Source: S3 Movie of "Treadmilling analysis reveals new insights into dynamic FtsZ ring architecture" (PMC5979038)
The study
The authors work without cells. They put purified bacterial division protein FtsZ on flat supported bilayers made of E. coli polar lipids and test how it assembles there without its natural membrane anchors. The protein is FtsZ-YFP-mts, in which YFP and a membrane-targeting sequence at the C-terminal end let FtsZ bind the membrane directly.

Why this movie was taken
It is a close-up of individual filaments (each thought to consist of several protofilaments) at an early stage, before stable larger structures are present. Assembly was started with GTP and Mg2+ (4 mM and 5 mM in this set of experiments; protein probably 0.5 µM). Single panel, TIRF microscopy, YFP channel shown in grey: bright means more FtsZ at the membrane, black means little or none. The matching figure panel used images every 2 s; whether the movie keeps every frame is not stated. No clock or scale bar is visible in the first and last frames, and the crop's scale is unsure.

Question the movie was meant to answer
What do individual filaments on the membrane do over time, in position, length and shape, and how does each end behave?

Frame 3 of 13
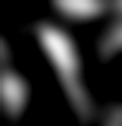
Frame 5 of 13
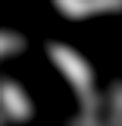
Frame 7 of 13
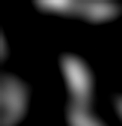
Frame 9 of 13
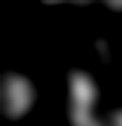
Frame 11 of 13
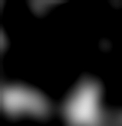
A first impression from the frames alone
The waist may act as an accidental fiducial mark that stays nearly still while the trailing end closes on it. Seen: in frames 5-8 the dim waist ahead of the body barely moves along the direction of travel, while the trailing end comes clearly closer to it and the dense part between them shortens. The waist shifts only modestly by frame 9. Established: in treadmilling, interior subunits stay put while the ends move; in sliding, every density feature travels with the ends. Inference: a density minimum that lags the rear fits subunit loss at the trailing end better than rigid axial sliding, which the earlier notes left open because all FtsZ is labelled. The test is imperfect: the waist may be a contact point between two filaments, and the brightest point of the body does move forward.

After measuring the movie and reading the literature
Filament's dim waist lags its rear end
In one blurred FtsZ filament the rear end closes in on a slower-moving dim spot ahead of it, in keeping with the paper's own plot of a shrinking tail and slower front, but the dim spot is too unstable to be trusted as a fixed mark on the polymer.

First, what cannot be done: the decisive tests, single labelled molecules or a bleached mark in this filament, are not possible with this uniformly labelled, blurred and enlarged clip. Everything rests on 1 filament and about five frames.

FtsZ filaments can appear to travel by growing at one end and losing subunits at the other while each subunit stays in place. The first reader proposed that a dim waist stays still while the rear closes on it, favouring loss at the rear over sliding.

The closing is seen. From frame 5 to 8 the rear moves 19 pixels, the brightest point 10, the front flank 8 and the waist about zero. The dense body shortens.

The waist is nevertheless a weak mark. In frame 5 it can be placed at either of two minima 12 pixels apart. In frames 6-8 the rear and waist speeds cannot be told apart (4.0±1.7 against 2.0±2.3 pixels per frame). Its brightness halves at frame 8 and triples one frame later, and as a two-dimensional saddle it is lost by frame 9. A changing gap between two blurred objects would do this more readily than a fixed thin stretch of polymer (inference).

A parameter scan of simple models disfavours rigid sliding (best error 5.30 pixels). It does not cleanly separate a slowly advancing front from a static one: the advancing front has the best single fit (2.34 against 3.06) and matches the flank, but the static front has the better median (4.42 against 5.59) and matches the waist. Sliding with shrinkage, or fragment capture, remains possible.

Nor is a lagging gap distinctive. Among sustained approaches of one bright spot toward a neighbour, the gap moved less than half as far in 46 of 128 cases in S2, 205 of 416 in wild-type S5 and 345 of 648 in the T108A mutant, whose rings the paper shows as static. These tracks are not independent. Sustained approaches were rarer in the mutant, 3.9% against about 7% of tracks, so movement differs between variants but the lag does not report it.

The source paper already plots the main content: Fig 1C marks a shrinking rear and a slower front for this filament. My readings, 55 and 25 nm/s, have a ratio of 0.45; the movie gives 0.50. Its single-molecule data give residence times, not positions along a moving filament. PMC11473364 reports that FtsZ monomers stay static in vitro while filaments appear to move.

Verdict: the lag is partly confirmed and its direction agrees with rear loss, but the fiducial argument is insecure and adds little to the authors' own kymograph.

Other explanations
1. Rear loss with motionless interior and front, waist a true fiducial (first reader), about 20%. For: waist net -2 to +3; lowest median model error, 4.42 px. Against: predicts flank +4 to +9, observed +16; waist depth unstable and saddle lost.

2. Sliding plus shrinkage, or capture and loss of small fragments, about 15%. With uniform label it can draw the same profiles as rear loss plus front growth. For: steps at 4-5 and 8-9, waist refilling in one frame; the paper reports breakage and diffusing fragments. No test here excludes it.

3. Rigid sliding without length change, about 5%. Worst best fit, 5.30 px; predicts flank +34 to +40 and waist +17 to +29.

Cross-cutting caution: a lagging gap is generic. Counts with ratio below 0.5 are 46/128, 205/416, 345/648 (S2, S5 wild type, T108A), and with ratio 0.25 or less 24/128, 125/416, 218/648. The tracks overlap in time, so these are not independent events, and peak jitter inflates lag. Against this caution: sustained approaches are rarer in T108A (648 of 16,568 tracks, 3.9%) than in wild type (7.0 and 7.3%), so motion itself does depend on the variant even though the lag does not.

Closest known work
PMC5979038 (source, opened): same filament, same rear-faster-than-front kymograph, same conclusion of trailing-edge loss. Left as new: only the naming of the waist and the fiducial argument, which is not secure.

PMC11473364 (opened): states that in vitro individual FtsZ monomers remain static while filaments appear to move (directional autocorrelation falls to zero, single-molecule tracks). This is the decisive type of test, for FtsZ in vitro but not for this filament.

PMC6917738 (opened): single Cy5-FtsZ lifetime about 6.6 s, and growing and shrinking zones from difference movies, with FtsA. No density mark.

PMC7320174 (opened): same chimera, ring speeds set by membrane binding and GTP hydrolysis. No interior mark found in passages read.

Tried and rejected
Same-filament search in S1, S2, S4, S5: no match (best 0.78; sequence matches to frame 8 at most 0.43). First saddle test gave no output; rerun on fewer frames, then restricted to sustained approaches because the first selection favoured jitter: the conclusion held, with 46/128 to 345/648 lagging. Single hand-set toy model replaced by a parameter scan, which weakened my preference for the half-speed front over the static front. Row-by-row tracking broadly agrees with the curved-axis kymograph. No consecutive frames identical; maximum 242, no saturation; 39-67% of pixels are clipped to zero, so faint links may be hidden. No fixed bead for drift.

